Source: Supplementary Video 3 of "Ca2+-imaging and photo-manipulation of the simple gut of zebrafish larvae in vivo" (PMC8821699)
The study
The authors image calcium in the gut of living zebrafish larvae and use light to stimulate chosen gut cells, to learn how muscle, enteric neurons and other cells control gut movement.

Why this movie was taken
It tests the function of the circular smooth muscles, flat cells that wrap around the gut. The larva, SAGFF(LF)134A; Tg(UAS: ChR2-eYFP), is 8 days old and expresses ChR2-eYFP mainly in these muscles. ChR2 is a cation channel that opens in blue light. A small spot of the posterior gut is irradiated with blue light for set periods; a separate movie shows control larvae expressing GFP instead. The larva is PTU-treated to reduce pigment, anaesthetised with Tricaine and embedded in 1% agarose. Single greyscale transmitted-light panel, side view, 40x water lens. Each frame is a 1 s exposure; playback is 5 times real time. No clock or scale bar is visible in the first and last frames, and the times of irradiation are not given.

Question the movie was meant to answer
Does gut shape or movement change when a small spot is lit with blue light, and if so, where and when?

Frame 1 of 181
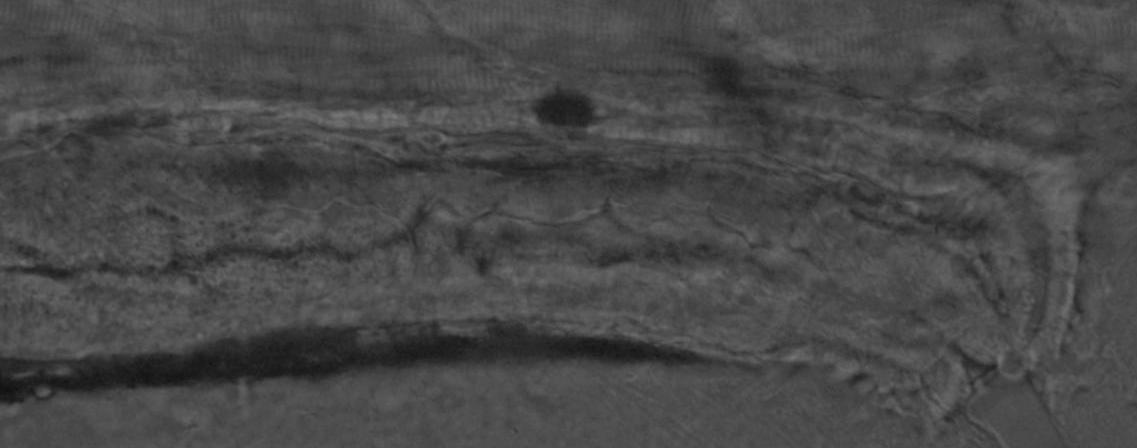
The posterior intestine of this living larva runs back to the vent, beneath trunk muscle whose fine striations are visible. Its wall is a simple tube: an epithelium faces the lumen, and thin circular and longitudinal smooth muscle surrounds it, with enteric neurons lying close to the muscle. In zebrafish, as in other vertebrates, circular muscle narrows the tube when calcium rises in its cells and myosin pulls on actin; enteric neurons and pacemaker-like cells coordinate such contractions into propagating waves.

The experiment bypasses those inputs. Blue light should open ChR2 in the muscle membrane, let cations in and depolarise the cells, probably opening voltage-gated calcium channels and triggering contraction. A direct effect should begin at the lit spot; spread beyond it would suggest coupling between muscle cells, recruitment of neurons or passive pulling on the wall.

For now the gut shows no obvious ring of constriction: its outer borders run smoothly, tapering gradually toward the vent. The epithelial surfaces lie close together along an irregular, folded lumen, whose scalloped margin offers a landmark for wall movement. Transmitted light shows neither ChR2-eYFP nor calcium, and one frame cannot establish whether the muscle is quiet or between spontaneous contractions.

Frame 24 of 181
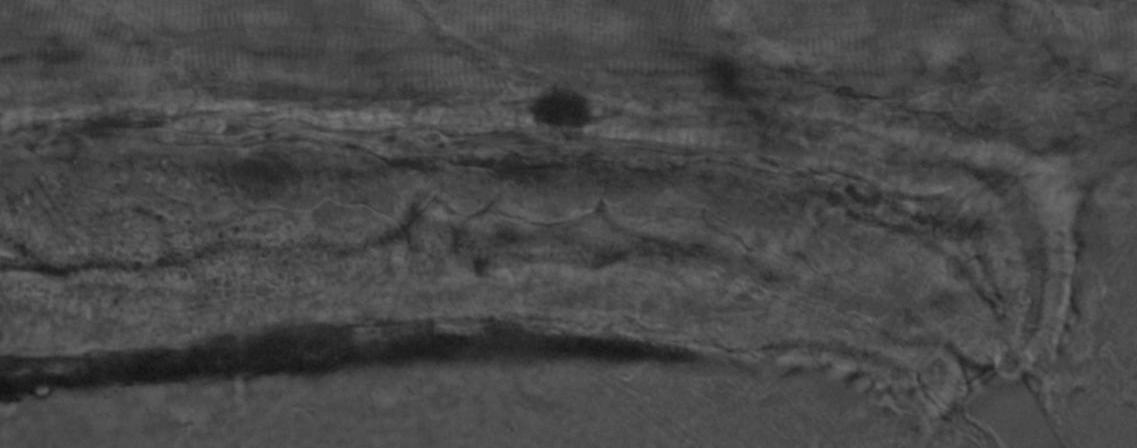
The lining makes a quick, reversible slide along the gut in the anterior part of the visible intestine. From the first frame the mucosa moves toward the vent, and by frame 4 it has travelled about a tenth of the gut's width. It recoils from the front backward: the anterior lining turns headward at about frame 4, while the branched fold where the lumen seam ends peaks near frame 7 and is back by about frame 15. The scalloped folds behind it follow later and less, and the vent stays still.

The dark seam where the epithelial surfaces meet breaks up during the slide, stays faint after the lining has come back, and returns only at frames 22 to 24. Its loss therefore probably reflects mucosa rolled or pressed out of focus rather than a contraction held all that time. No ring of constriction forms; the ventral border bulges slightly outward, which fits longitudinal muscle shortening the wall, or contents arriving from ahead, better than a circular squeeze here.

ChR2-driven contraction is one explanation and spontaneous motility another. With irradiation times unknown, this single episode cannot separate them.

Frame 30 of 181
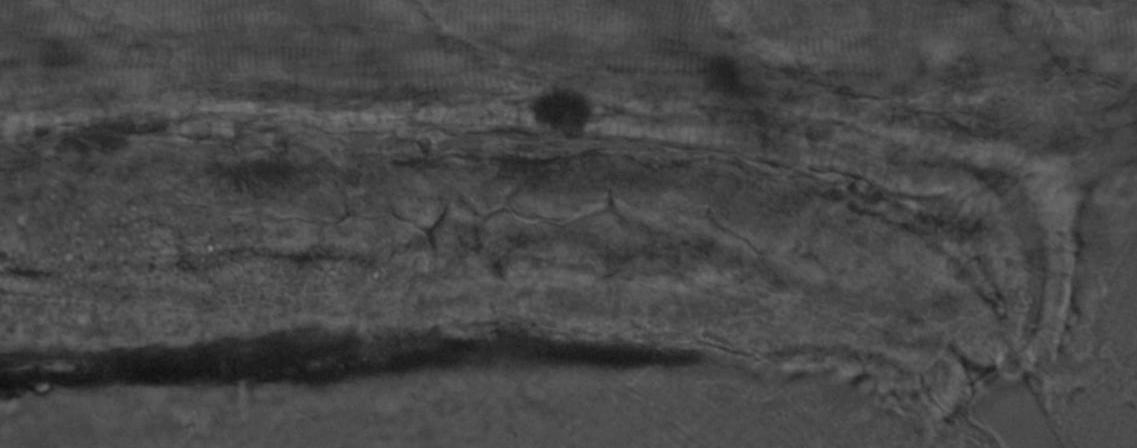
The mucosa of the visible gut moves again, and this time the movement can be seen to travel from front to back. The most anterior lining starts sliding toward the vent at about frame 23, and the branched fold where the lumen seam ends is moving by about frame 26. The scalloped folds behind it follow later and less, and the tissue at the vent scarcely moves, so the mucosa between is being shortened lengthwise. The pigment cell above the gut stays put, so the whole larva has not drifted.

The anterior seam breaks up once more and a nearby fold changes contrast, which suggests that the lining also rolls or shifts in depth. Neither outer border shows a local ring of constriction; the ventral border ahead of the scalloped folds instead bulges out by roughly a twentieth of the gut's width. Longitudinal muscle shortening the wall would both crowd the lining and thicken the tube; circular muscle squeezing farther forward and pushing contents back could do the same.

This second onset comes roughly 20 to 25 seconds after the first. Such recurrence could reflect spontaneous motility or repeated light pulses, and two episodes cannot tell them apart.

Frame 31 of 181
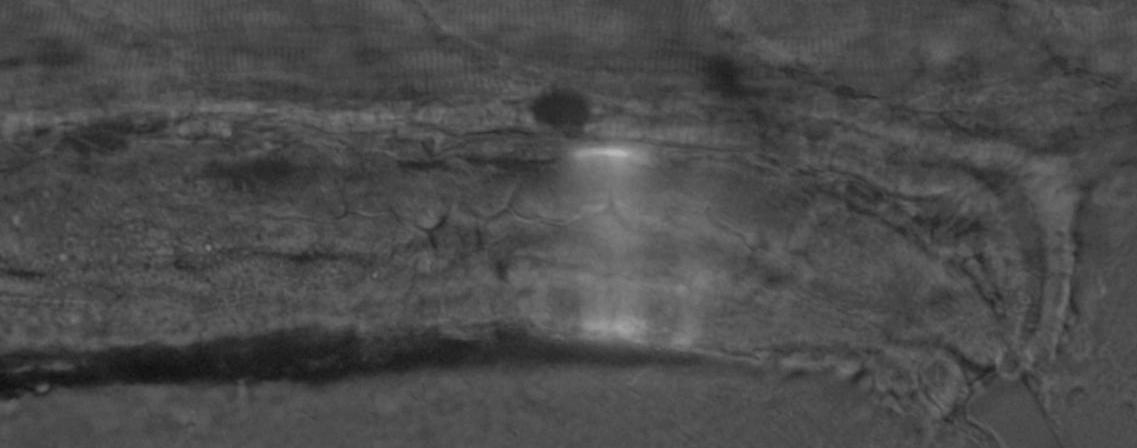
The blue light is now reaching the gut wall, and ChR2 in the lit circular muscle should be opening and depolarising those cells. A glow absent one frame ago crosses the gut midway along the scalloped folds, brightest at the upper and lower walls. This is probably eYFP fluorescence, perhaps with some scattered blue light. A thin circular layer would look brightest there because it is seen edge-on, and the faint crosswise strips near the lower wall fit muscle cells wrapping the tube.

The muscle has not visibly contracted yet: the lit walls stay about as far apart as before, and the pointed lumen fold between them keeps its place. Smooth muscle generally needs time for calcium entry and myosin activation before it shortens.

No such glow accompanied the two earlier movements, so they were probably spontaneous rather than light-driven. Any response must therefore stand out from this background motility.

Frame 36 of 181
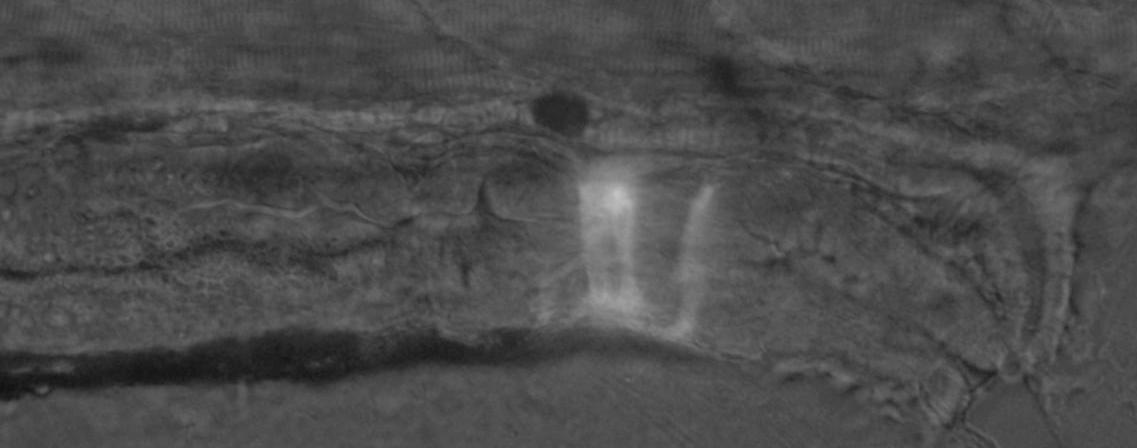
The lit circular muscle contracts and pinches the gut into a local ring, the first clear constriction in this movie. Both walls at the lit spot have moved inward, narrowing the muscle's outline there by roughly a fifth to a quarter. The inward movement starts within about a second of the glow appearing and is plain by frame 33. The dorsal wall does most of its travel in those first two seconds, while the ventral wall is still edging inward at frame 36, so this is a building squeeze rather than a twitch. This timing and location fit ChR2 depolarising the muscle directly, though the control larvae must rule out an effect of light itself.

As the ring closes, eYFP resolves into separate bands running across the gut, as expected of circular muscle cells, probably because their wall moved into focus. The lumen seam beneath disappears, the dorsal wall just ahead domes outward, and the mucosa there slides away from the vent, probably squeezed out of the ring. Much of that slide may be recovery from the earlier spontaneous shift, since the anterior seam also returns. The vent end barely moves, and no ring travels along the gut.

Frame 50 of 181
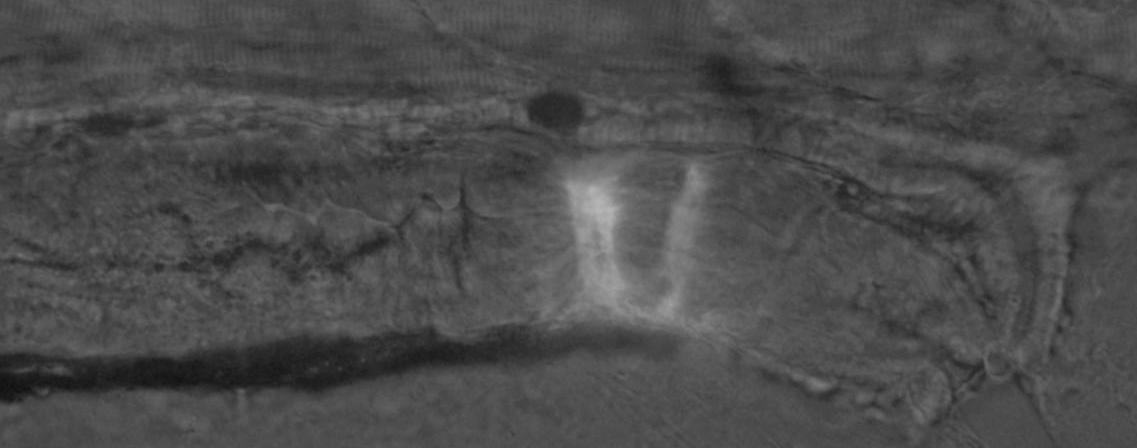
The lit circular muscle holds its squeeze for as long as the glow persists, now about 20 frames. The ventral wall finishes moving inward by about frame 40, after which the ring stays about as narrow, so continued ChR2 current probably keeps calcium high enough to sustain myosin tension without obvious relaxation. The ring does not travel, but the eYFP bands creep slightly away from the vent. The band nearer the vent also slides dorsally without changing length, so the wall there is probably shifting or rolling.

On the vent side, the folded lumen seam fades by about frame 45 into smoother mucosa. The ring's pull may have pressed this lining together or rolled it out of focus.

From about frame 45 a third movement resembling the two earlier ones begins, roughly 22 seconds after the second. The anterior lining slides toward the vent while, from frames 48 to 50, the branched fold, the ring and to a lesser degree the vent and pigment cell are drawn headward. The gut is thus being shortened from both sides, the arched upper wall flattens, and the ventral border ahead of the ring begins to bulge. Longitudinal muscle shortening would explain this convergence, so spontaneous rhythmic motility probably continues around the light-driven contraction.

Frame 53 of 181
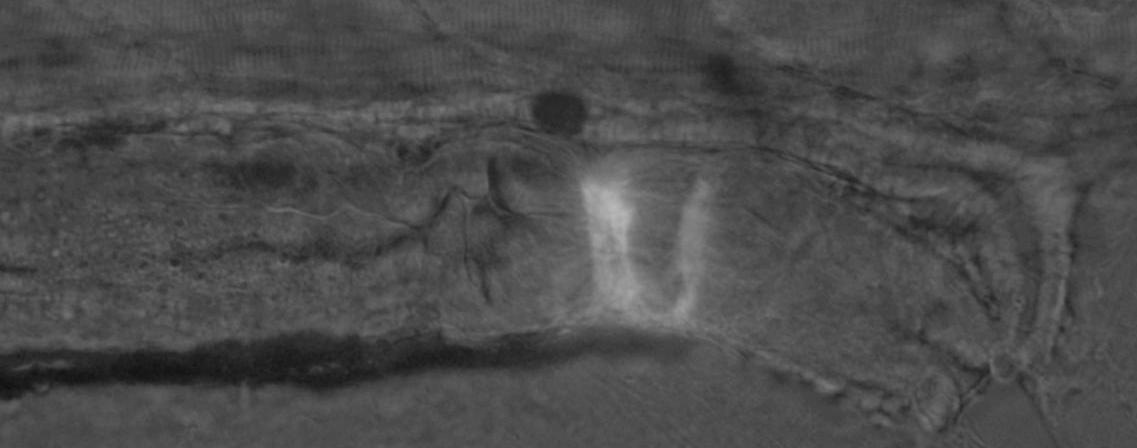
The third spontaneous-looking movement now reaches the light-held ring and pushes mucosa toward the vent against it. The branched fold starts back toward the vent around frame 52 and speeds up by frame 53. The eYFP bands follow mainly in the last frame and travel about half as far, and the vent and pigment cell slide back by only a seventh to a quarter as much. Part of this motion is recoil, since all of these structures had just been drawn headward. The graded displacement resembles the second episode, so its drive probably lies farther forward.

The gap between fold and ring shrinks, and the dorsal wall just ahead of the ring arches up again, as expected if tissue is being crowded there. The ring stays closed but is carried along, showing that contracted muscle remains movable with its wall. Whether it resists the push is unclear, since the vent end moves little even without it.

The band nearer the vent loses its dorsal tip, perhaps because that wall rolled out of focus; no constriction spreads beyond the ring.

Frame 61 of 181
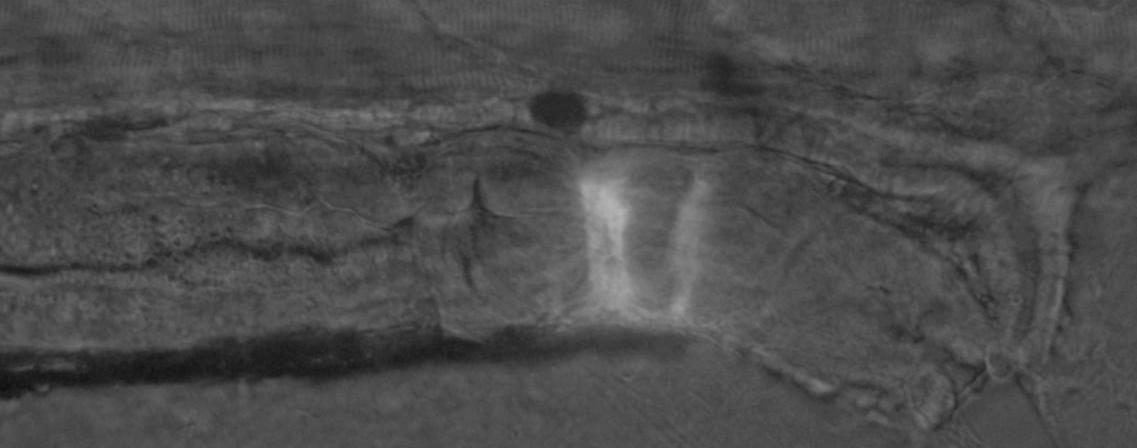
The third spontaneous-looking movement reverses while the light-held ring persists. The branched fold reaches its farthest point toward the vent around frame 54, recoils headward within two to three frames, then wavers and settles. The anterior lumen seam is restored by frame 58. Muscle farther forward has probably relaxed, letting the elastic wall and displaced mucosa spring back; continuing pressure from the closed ring could contribute, but the earlier episodes also reversed, so the ring is not required.

The small loop linking the seam to the branched fold opens and fades as the gap to the ring widens, as expected if crowded lining unfolds or rolls out of focus. A notch on the ventral margin hardly shifts, suggesting that the lining slides relative to the tissue beneath.

The eYFP bands return only slightly headward and keep their spacing and dorsoventral extent. After about 30 frames of light, the lit circular muscle therefore remains contracted, and its ring has neither spread nor started a wave.

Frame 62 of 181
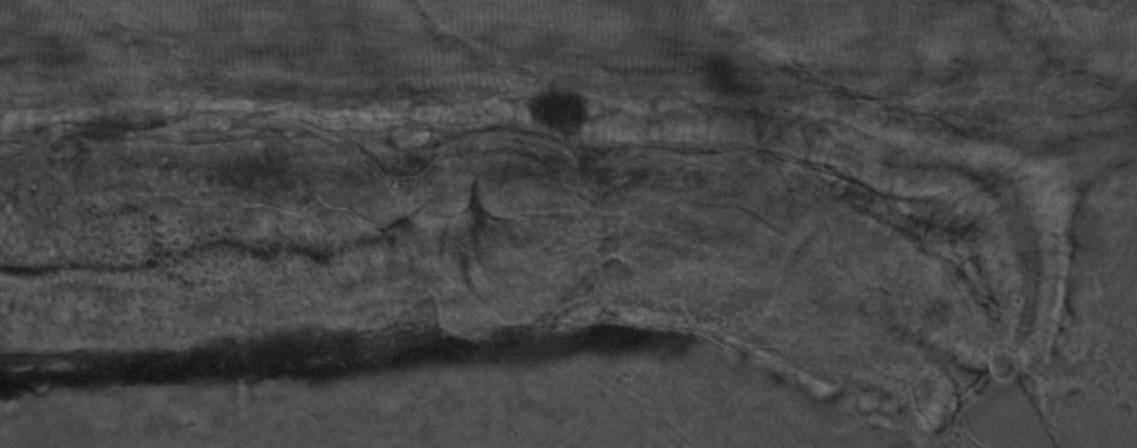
The blue light has gone off, so ChR2 in the circular muscle should now be closing, yet the muscle has not visibly relaxed. The eYFP bands vanish between one frame and the next after about 31 frames. That is far too abrupt for loss of the protein, so it marks the end of excitation.

Without the glow, the ring's effect on the wall is easier to see. The dorsal border still dips inward, the ventral tissue and its pigment arch up beneath the same spot, and fine lines in the wall converge on it from the head side. The branched fold just ahead barely moves.

ChR2 generally closes within tens of milliseconds, so the remaining squeeze probably reflects slower steps: repolarisation, calcium removal and myosin dephosphorylation. If light was holding the ring, it should open over the coming seconds, and mucosa displaced ahead of it should return toward the vent.

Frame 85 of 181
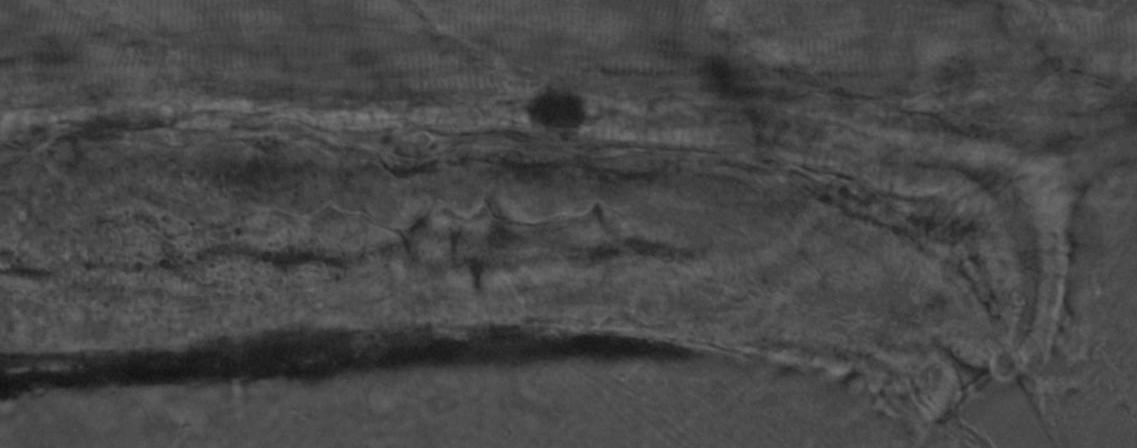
The formerly lit circular muscle relaxes and the gut widens again, strong evidence that ChR2 activation was holding the ring closed. The release has a fast and a slow part. Within about 4 frames of the light going off, the ventral arch has lost roughly half of its height, the dorsal dip shallows and the lines converging on the ring fade; a shallow ventral arch remains and flattens only by about frame 85. The fast part fits calcium removal and myosin dephosphorylation, with elastic wall recoil probably helping; the tail may be residual muscle tone or slow creep of the wall.

The mucosa also recovers late. On the vent side of the branched fold, the lumen seam re-forms only from about frame 77, and the scalloped fold with its pointed tip returns by frames 81 to 85, probably as pressed or rolled lining unfolds.

The branched fold barely moves during release, so closing the ring probably displaced it less than I suggested. A fourth spontaneous-looking movement then arrives: the anterior lining slides toward the vent from about frame 72, the branched fold follows from about frames 77 to 81, and both then partly return. It comes roughly 25 seconds after the third and may have helped reopen the folds and flatten the last of the arch.

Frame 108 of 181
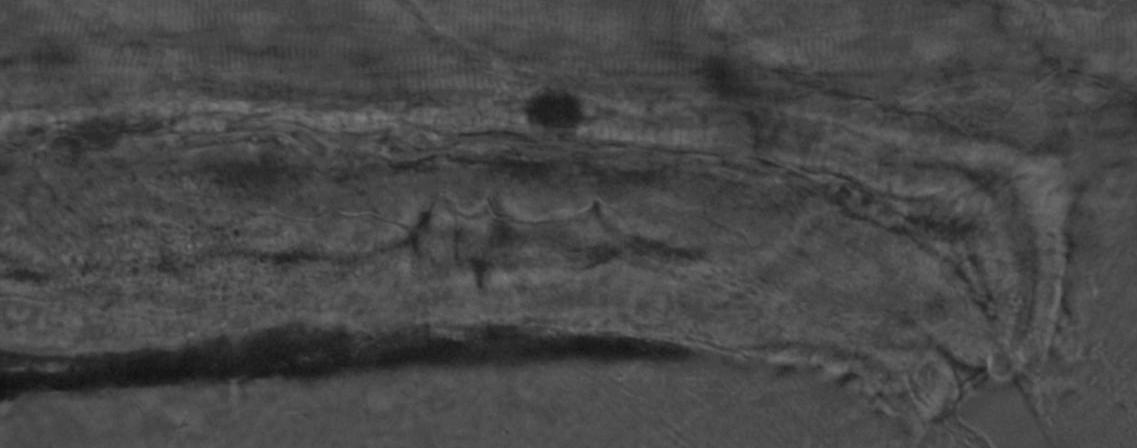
With the light still off, the gut returns to its background rhythm, and the formerly lit circular muscle stays relaxed. The lining first drifts slowly headward, then is tugged headward more sharply at about frames 95 to 97, most strongly toward the front. The anterior lumen seam sharpens over the same time and is continuous by frame 100.

A fifth spontaneous-looking movement then travels from front to back. The most anterior lining slides toward the vent from about frame 98, the branched fold jumps that way between frames 100 and 105, and the pointed scalloped fold behind it follows a little less than half as far. The anterior seam breaks up and the ventral border bulges slightly outward; the vent and pigment cell scarcely move. A headward tug followed by a passing push fits a wave of muscle shortening that first pulls the wall behind it forward, probably in longitudinal muscle.

It follows the fourth by roughly 25 seconds, in line with the spacing of the earlier ones. Because the rhythm ran before, during and after light, it probably has its own pacemaker or enteric drive; the movie cannot say which. The formerly lit wall does not pinch, so this activity did not reproduce the light-held ring.

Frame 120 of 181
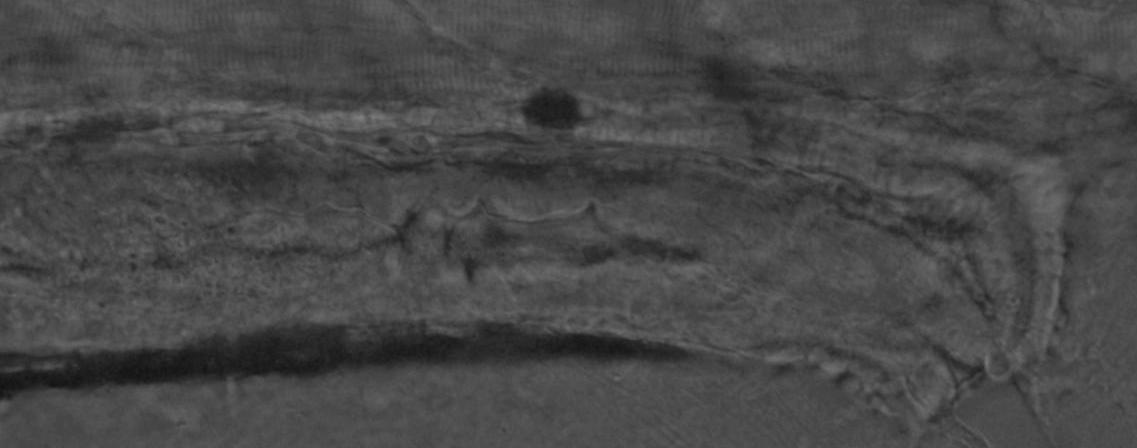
The gut recovers from the fifth spontaneous-looking push, and the formerly lit circular muscle stays relaxed. The branched fold stays near its limit until about frame 110, drifts headward fastest between frames 110 and 114, and then slows clearly. The pointed scalloped fold moves back about a third as far, while the vent and the pigment speckling along the ventral margin barely shift. The mucosa between the two folds is therefore being stretched out again lengthwise, the reverse of the shortening during the push, and it slides over the tissue beneath it.

As the fold retreats, the anterior lumen seam rejoins into a nearly continuous line by about frame 114, so the opposed epithelial surfaces have probably rolled back into focus. The return takes about ten seconds, whereas the jump took about five and the third movement recoiled in two to three. A retreat that decelerates could be gradual loss of muscle tone or a damped elastic return of the wall; its shape alone cannot tell them apart.

No glow, pinch or new push appears, which still fits the roughly 25-second spacing.

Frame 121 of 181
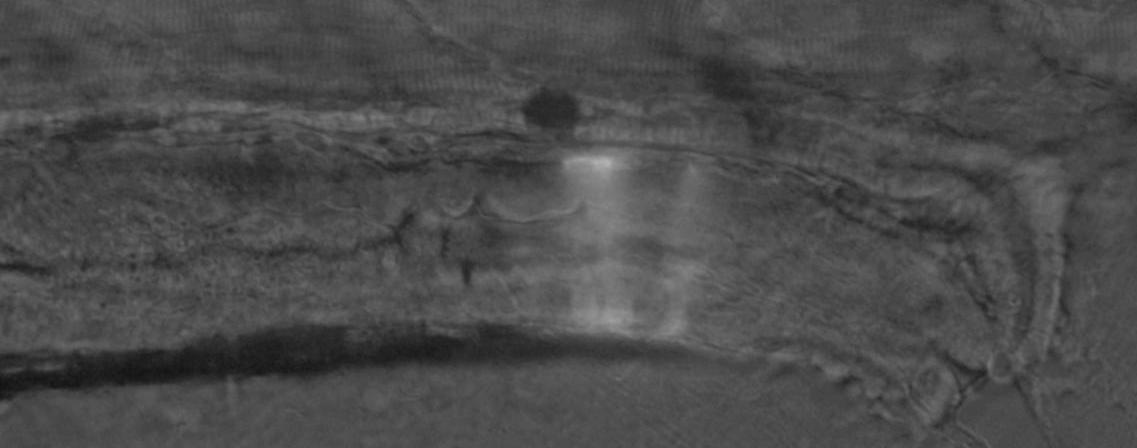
Blue light reaches the same stretch of circular muscle again, so ChR2 should be reopening and depolarising the cells that relaxed after the first pulse. The eYFP glow returns between these two frames, 59 frames after it went off, with a broad band and a fainter one crossing the gut toward the vent. Its return shows that the muscle still carries the channel, making this a repeat test of the same cells.

The outer borders have not clearly narrowed, but the lining at the lit edge may already be responding. The lining beside the pointed scalloped fold shifts headward about twice as far as the branched fold, and the dark lumen seam under the light fades. A headward tug also preceded the fifth spontaneous push, but that one was strongest toward the front; this shift is strongest at the lit edge, so it is probably early squeezing, although the glow may hide part of the seam and some of the motion may belong to the rhythm.

A spontaneous push is due within several seconds; a local pinch, rather than lining movement alone, would distinguish the light response.

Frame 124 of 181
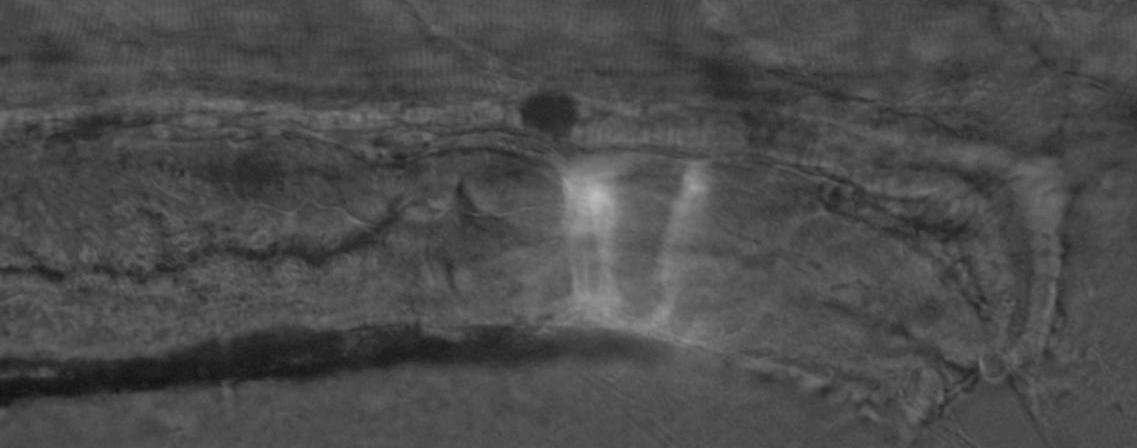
The relit circular muscle contracts again, so the same stretch of gut pinches with each of two light pulses. The walls at the eYFP bands start inward by frame 122, most of the narrowing is done by frame 123, and by frame 124 the muscle's outline is roughly a fifth narrower. The dorsal wall dips, the ventral border arches up, and fine lines converge on the ring from the head side. Direct ChR2 depolarisation explains this better than a chance spontaneous movement, none of which pinched the wall here.

As the ring closes, the eYFP bands sharpen into narrow strips, again probably as the tightening wall moves into focus. The branched fold and its neighbour shift headward by about a tenth of the gut's width and the dorsal wall ahead domes, as if lining is squeezed out of the ring. The vent end is also drawn headward, more than the pigment cell, so the ring probably pulls passively on the wall behind it.

The sixth spontaneous-looking movement starts at almost the same moment: by frame 124 the most anterior lining is sliding toward the vent, about 25 seconds after the fifth began. Some of the headward shift farther back may therefore be the tug that precedes each push. No second ring forms, and no constriction has travelled onward.

